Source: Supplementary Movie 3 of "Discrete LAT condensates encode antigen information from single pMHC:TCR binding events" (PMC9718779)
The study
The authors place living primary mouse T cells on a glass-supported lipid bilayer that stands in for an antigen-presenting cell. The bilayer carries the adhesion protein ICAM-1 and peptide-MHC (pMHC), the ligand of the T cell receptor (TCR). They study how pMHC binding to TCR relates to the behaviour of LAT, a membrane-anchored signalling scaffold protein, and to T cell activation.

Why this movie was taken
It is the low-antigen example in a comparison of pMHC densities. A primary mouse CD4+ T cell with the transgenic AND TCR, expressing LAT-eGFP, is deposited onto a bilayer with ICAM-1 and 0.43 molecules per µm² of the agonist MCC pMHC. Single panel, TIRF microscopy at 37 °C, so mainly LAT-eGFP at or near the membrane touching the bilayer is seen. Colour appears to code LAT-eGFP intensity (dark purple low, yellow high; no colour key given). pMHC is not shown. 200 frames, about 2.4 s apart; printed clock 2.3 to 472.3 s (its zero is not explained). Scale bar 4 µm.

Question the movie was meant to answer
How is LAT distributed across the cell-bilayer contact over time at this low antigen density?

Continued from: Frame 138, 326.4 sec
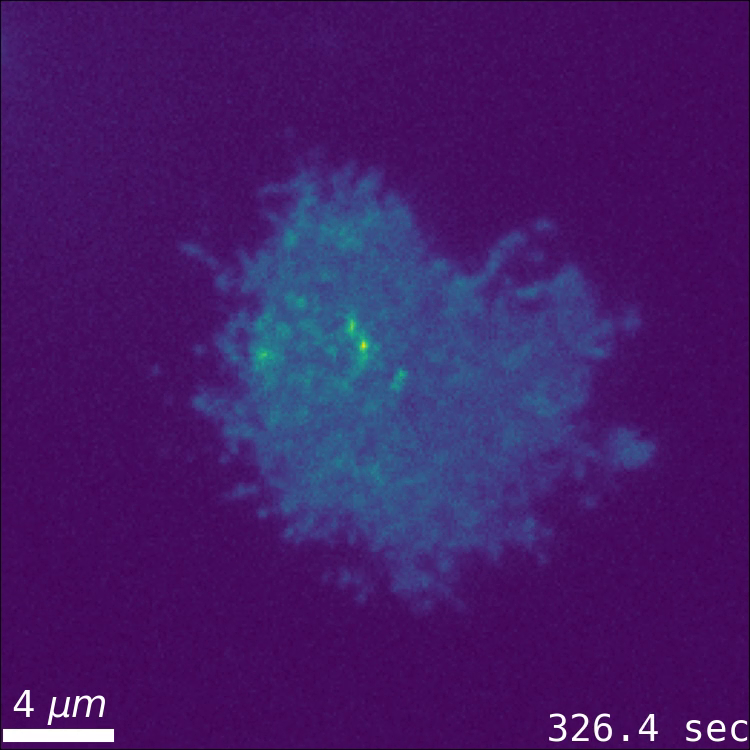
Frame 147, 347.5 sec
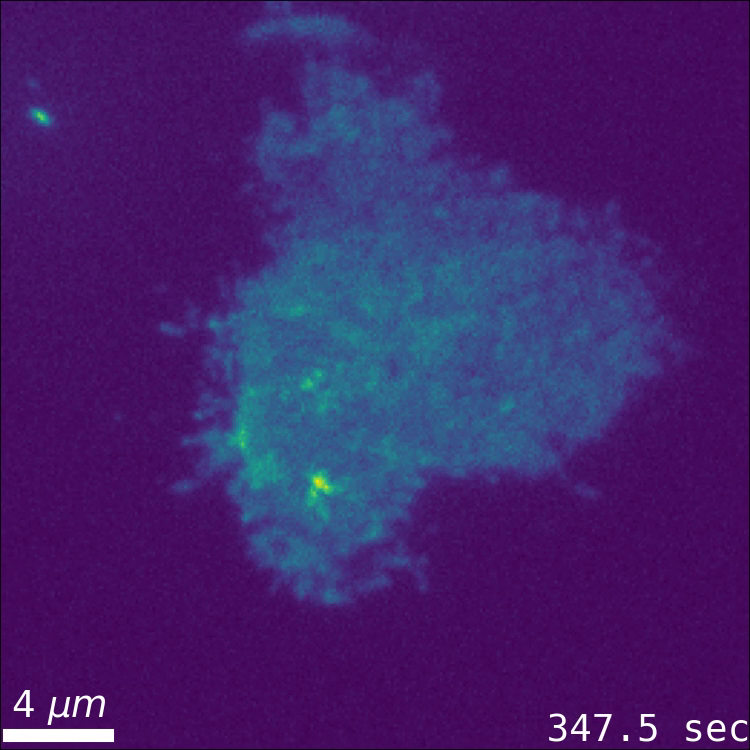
The T cell commits to repolarising, but its front soon turns. An arc of membrane closes around the notch in the upper-right margin and contact fills in behind it by 333 s. New arcs keep landing ahead until 338 s. The far upper-right edge then withdraws nearly 3 µm as the upper flank advances, its leading arc moving about 0.4 µm/s from 340 s, probably because actin protrusion shifts between competing sites. By 347 s the flank below draws in, and patchy contact widens the formerly pointed rear.

The central LAT spots, if correctly matched, drift about 2 µm rearward, away from the advancing fronts, and fragment. They end off-centre, so rearward flow now fits better than the centripetal gathering I proposed. Nearer the rear, a faint LAT patch becomes a bright spot by 338 s and stays within about 0.6 µm, briefly resolving into several granules. A local condensate fits, but folded rear membrane or a vesicle remains possible. New lobes again hold mostly even LAT, with no contact-wide clustering.

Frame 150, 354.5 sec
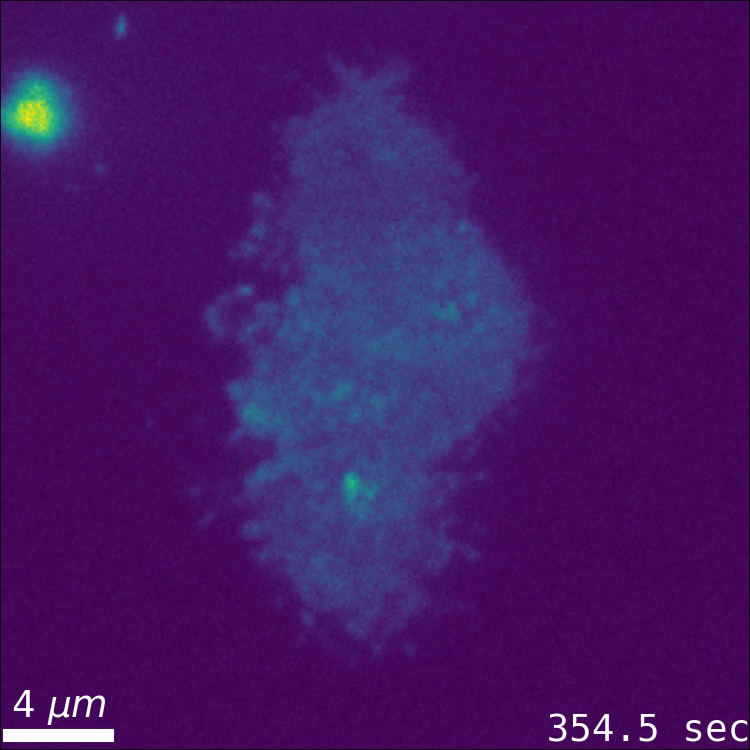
The T cell gives up its right-hand lobe and elongates into a spindle, so the region I called its rear is now one of two protruding ends. The right margin withdraws almost 5 µm in 7 s, nearly 0.7 µm/s. It keeps a smooth edge for most of that time and leaves few tethers, so contraction or lost actin support probably lifts weakly anchored lamella rather than tearing off strong LFA-1–ICAM-1 adhesions. The lower end advances about 1.5 µm. The upper lobe's patches fill in, but the arc ahead of it lifts without joining.

The bright LAT spot persists and shifts about 1.2 µm to the right, mostly in the last frame; fainter central spots may shift similarly. This no longer fits rearward flow from the right front, and whole-cell sliding could contribute. Small LAT spots near the retracting margin stand out only at the end, so condensates, vesicles and gathered membrane all remain possible. A neighbour, probably another LAT-eGFP cell, touches down and broadens, so the overall dimming is probably display rescaling.

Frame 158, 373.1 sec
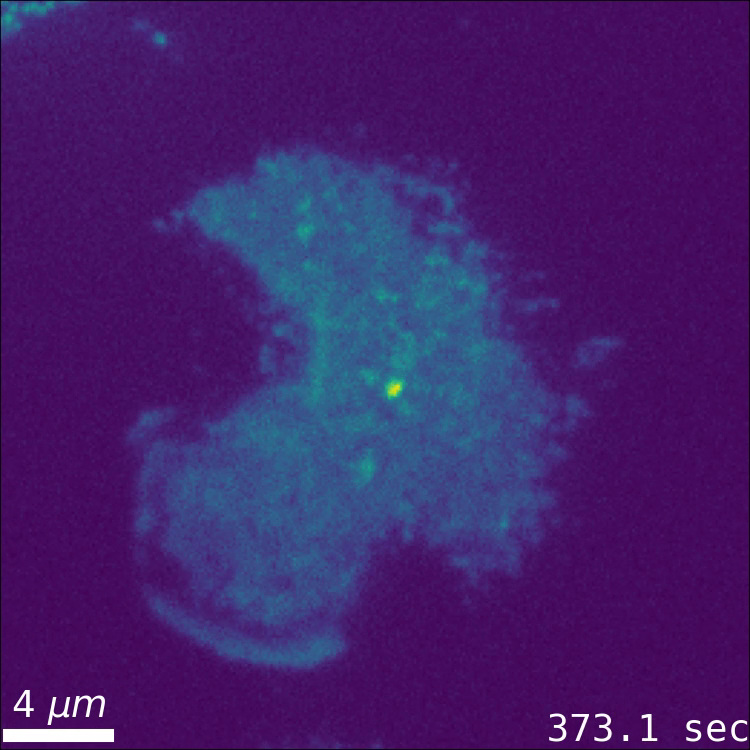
The T cell drops its spindle shape and repolarises around a new lower-left front. The upper tip withdraws about 4 µm between 357 and 362 s, and the lower tip draws back too, so neither held as a front. The lower half then broadens and splits into two lobes. The left one advances about 0.4 µm/s from 366 s, with a smooth rim that ends as an arc ahead of a gap, while the right one frays. Actin protrusion has probably become concentrated on the left.

The persistent LAT spot travels nearly 4 µm, elongates, then becomes compact. After 366 s, it and a newer spot move away from the new front at roughly 0.2 µm/s while the upper margin stays nearly still, favouring rearward actin flow over whole-cell sliding. Its lifetime of about 35 s and increased contrast with neighbouring membrane suit a LAT condensate, though a vesicle remains possible. The final overall brightening follows the neighbour's exit, supporting display rescaling. The new lobe's LAT remains mostly even.

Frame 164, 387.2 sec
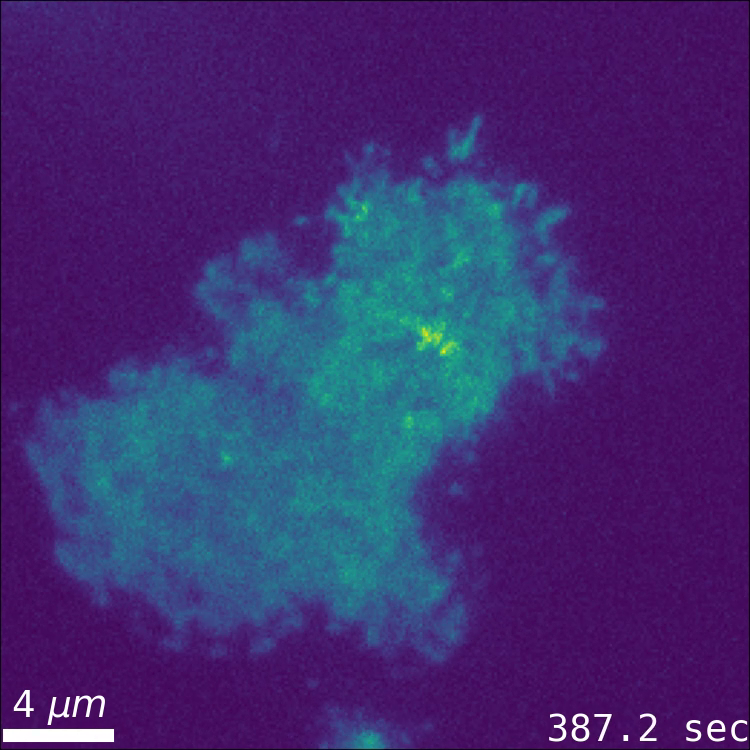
The T cell follows through on its lower-left front, then stalls. Its left rim advances about 4 µm by 380 s, faster than 0.5 µm/s, and contact fills in behind the arc. Actin protrusion probably drives this before LFA-1 secures the membrane. The rim then frays and draws back about 1 µm. The upper body's left side withdraws roughly 5 µm and the right-hand lobe collapses, while finger-like contacts fringe the upper margin, probably as contraction reshapes it into a rear. A small lobe also lands in the upper-left notch from about 382 s.

The persistent LAT spot moves another 2.4 µm away from the front, near 0.17 µm/s, then breaks into a short string. This supports rearward actin flow, although sliding of the upper body could now contribute. A new faint spot emerges in the front lobe at 380 s, seconds after membrane landed there, and moves about 1.4 µm inward. Delayed onset fits local LAT condensation, but a vesicle remains possible. The dip at 378 s accompanies a bright corner object, so it is probably display rescaling.

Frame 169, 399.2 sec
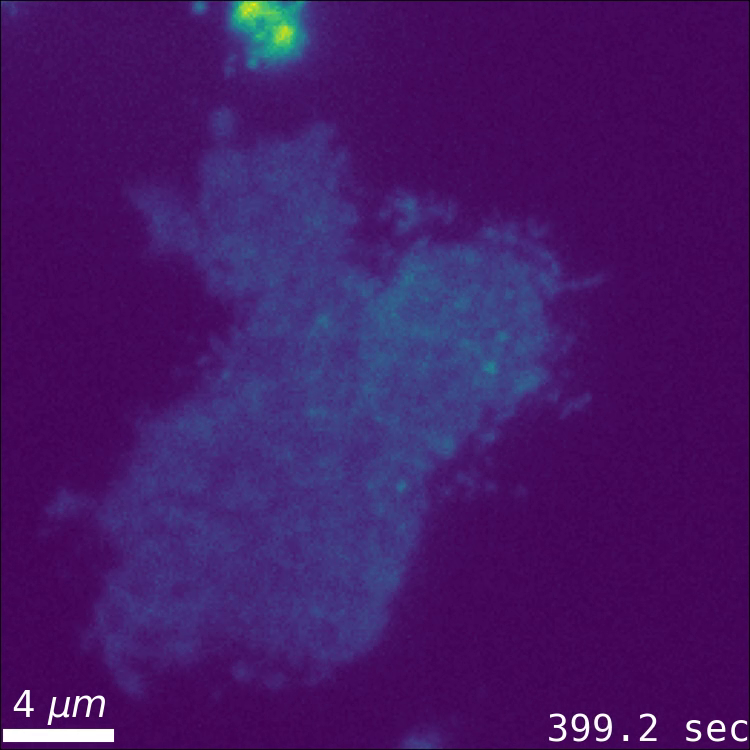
The T cell splits its front again: the small notch lobe from about 382 s becomes a major protrusion while the lower-left front loses its left side. Separate patches touch down ahead of the notch lobe by 390 s and are joined to it by 392 s. Its edge gains roughly 4 µm overall, consistent with actin-driven ruffles landing before LFA-1 secures them. Meanwhile the left rim draws back over 2 µm, the lower-right lobe breaks up, and the right-hand body's upper margin retracts, leaving finger-like contacts. Below, an arc lands and advances, but the lower margin gains little net ground.

The persistent LAT spot recompacts from its string by 392 s, then keeps moving away from the new lobe, about 2.3 µm in all at 0.19 µm/s. Rearward actin flow fits, though body sliding could contribute. The front-lobe spot broadens and fades into granules, weakening its reading as a stable condensate. New contact stays mostly even. Dimming from 392 s accompanies a bright neighbour's arrival, so it is probably display rescaling.

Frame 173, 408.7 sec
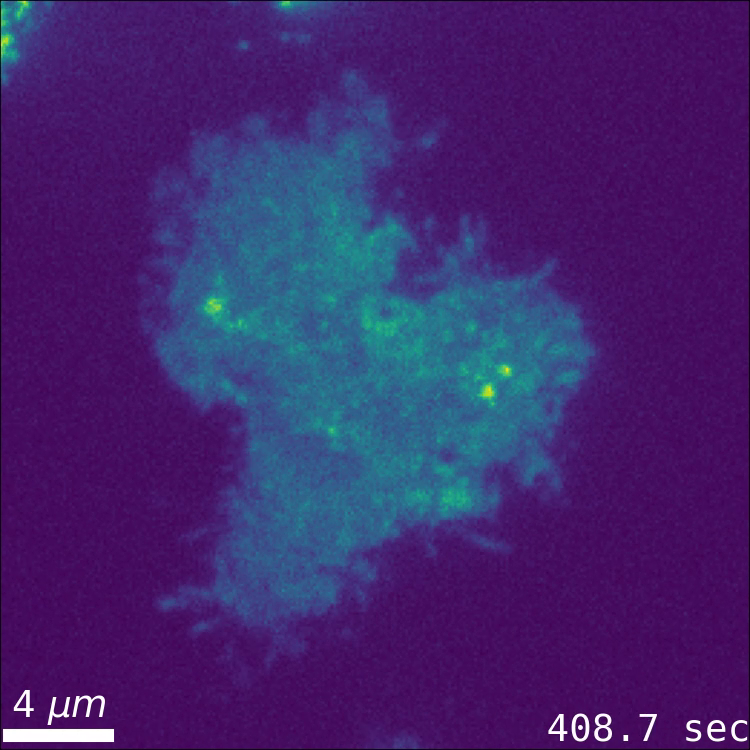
The T cell gives up its lower-left front and shifts its contact to the upper lobe and right-hand body. The lower-left margin withdraws steadily, about 4.5 µm at nearly 0.5 µm/s, keeping a fairly smooth edge before ending with finger-like tethers. A dim band crosses that lobe at 406 s, probably membrane lifting as contraction overcomes LFA-1 anchorage. Meanwhile the upper lobe first draws in its left flap, then broadens leftward. A patch in the notch joins the contact by 406 s, and the right margin gains about 1.5 µm.

The persistent LAT spot and a companion shift together only about 1 µm downward, near 0.1 µm/s. The upper margin beside them retracts similarly, so body sliding now explains this as well as actin flow. In the upper lobe, diffuse LAT appears at 404 s and sharpens into a bright spot by 409 s. Local condensation fits, but membrane gathered from the withdrawn flap or a vesicle could too. Most LAT stays diffuse; overall brightening follows a neighbour's withdrawal, so it is probably display rescaling.

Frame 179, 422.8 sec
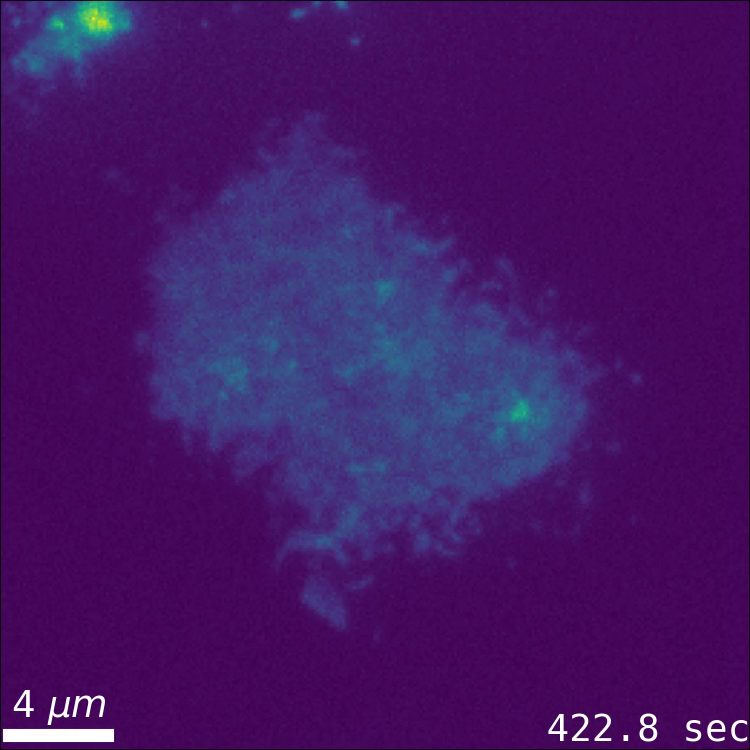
The T cell finishes giving up its lower-left front, then pulls itself into one compact, finger-fringed contact instead of choosing a new front. The remaining lobe frays into retraction-fibre-like threads and is nearly gone by 413 s, its margin falling back about 3 µm, probably as contraction overcomes the last LFA-1 adhesions. The notches on both sides then fill while the upper tip withdraws about 1.5 µm and fingers at the right come and go. At the end, a detached patch lands below, perhaps the start of another protrusion.

The upper-lobe LAT spot travels about 2.4 µm downward, near 0.17 µm/s, and loosens into a patch; the persistent right pair moves about 1.4 µm and ends as one main spot, perhaps merged. The upper margin retreats in the same direction, so body sliding and actin flow both fit. A central spot sharpens at 416 s, then spreads and fades within about 5 s; either a short-lived condensate or a passing vesicle fits. The neighbour's return probably rescales the display, explaining the overall dimming.

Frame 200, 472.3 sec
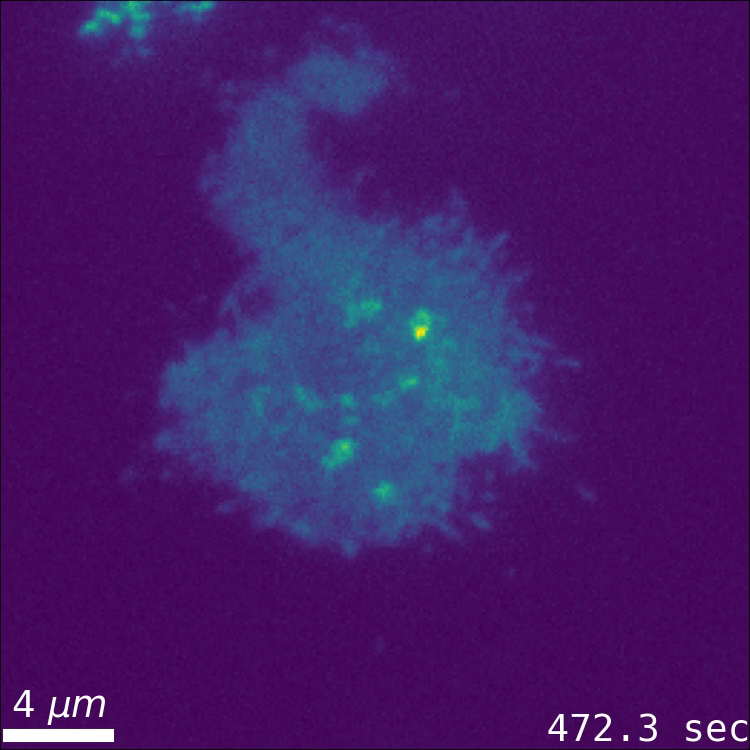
The T cell ends the movie still switching direction. The patch below does not hold; another lands further left by 432 s, and a broad lobe spreads there by 446 s. By 456 s that lobe has mostly lifted, while an arc-fronted upper lobe has advanced nearly 5 µm and a lower-right extension has formed. The upper lobe fills in, then narrows into a hook as the extension withdraws. Actin protrusion probably keeps shifting between sites while contraction peels weakly anchored membrane.

One left-side LAT spot moves about 2 µm away from the lower-left lobe by 446 s, near 0.15 µm/s, then nearly stops as that lobe lifts. This favours flow tied to protrusion. The long-lived right pair's merged spot dims and is lost by 446 s. By 472 s several spots lie in the older, finger-fringed contact, while the upper lobe stays mostly even. Overall, LAT at this antigen density remains mostly diffuse, with sparse, transient spots that are probably local condensates, though vesicles cannot be excluded.

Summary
The T cell uses LFA-1 to grip ICAM-1, while actin protrusion and contraction probably reshape the membrane from which TCRs sample sparse pMHC. In other work, bound TCR triggers Lck and ZAP-70, and phosphorylated LAT condenses with Grb2, SOS and PLCγ1; single activated TCRs can produce one abrupt condensate after tens of seconds (PMC13643308).

Here the cell starts with a small, polarised contact. By 36 s it has spread in a new direction to about 145 µm², peaks near 230 µm² at 55 s, and then changes direction repeatedly. It rounds up at about 95–130 s, 300–317 s and 422 s, but each pause ends in new protrusion, with strong fronts at 196, 236, 267 and 373 s. Membrane often lands as an arc ahead of the front (373 s) before contact fills in.

Discrete LAT spots stand out within the flat contact from about 79 s. They come and go, drift and fragment, while most LAT stays diffuse. At 472 s the cell is still remodelling, with several spots in the older contact beneath a nearly even upper lobe.

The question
At this antigen density, LAT is mostly diffuse, with a few local bright spots that usually last seconds to tens of seconds and no contact-wide clustering. The spots lie mainly in older contact, while fresh lobes are nearly even; 158.7, 373.1 and 472.3 s show this best, and 267.0 s shows a looser cluster. In the paper's single high-density example (15.9 pMHC per µm²), counted the same way, LAT spots are about three times denser, and the contact is smaller and stays in place; one cell each cannot prove that density is the cause. The movie answers the distribution question clearly from about 79 s, but only partly before then, when folded membrane at the rear confuses the picture. It does not show that pMHC binding causes the spots: pMHC is unseen, vesicles or folds could mimic condensates, and display rescaling prevents reliable intensity comparison over time.

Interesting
First, new lamella usually lacks LAT spots (158.7, 373.1 s), although a spot appeared in a small fresh contact near 267 s. Well inside the contact, spots are at least twice as sparse where contact is 10–30 s old as where it is older than 45 s. Antigen search and the delay before LAT condenses could explain this; in the paper's close-up with labelled pMHC, LAT brightens roughly 40 s after the ligand is first marked. Exclusion of spots from lamellae is an alternative. Moderately sure of the pattern; image pMHC binding and LAT together, and compare null pMHC.

Second, several spots move away from new fronts at 0.15–0.25 µm/s, as near 373 s. Actin flow may carry condensates, though body sliding sometimes fits too. Moderately sure; co-image F-actin, then block flow with combined actin inhibitors.

Third, a few spots outlast the others: one from about 269 to 319 s, and one that seems to persist from about 338 s to at least 423 s, both breaking up and recompacting. They could be renewed condensates, several neighbouring ones, or vesicles, which in Jurkat cells on stimulatory glass reach the contact only 45–60 s after landing (PMC5964120). Near 147 s a fading spot and its arriving neighbour could easily be taken for one, so long lifetimes need care. Low confidence, because identity rests on frame matching; image Grb2 with a vesicle marker, and photobleach LAT to test exchange.

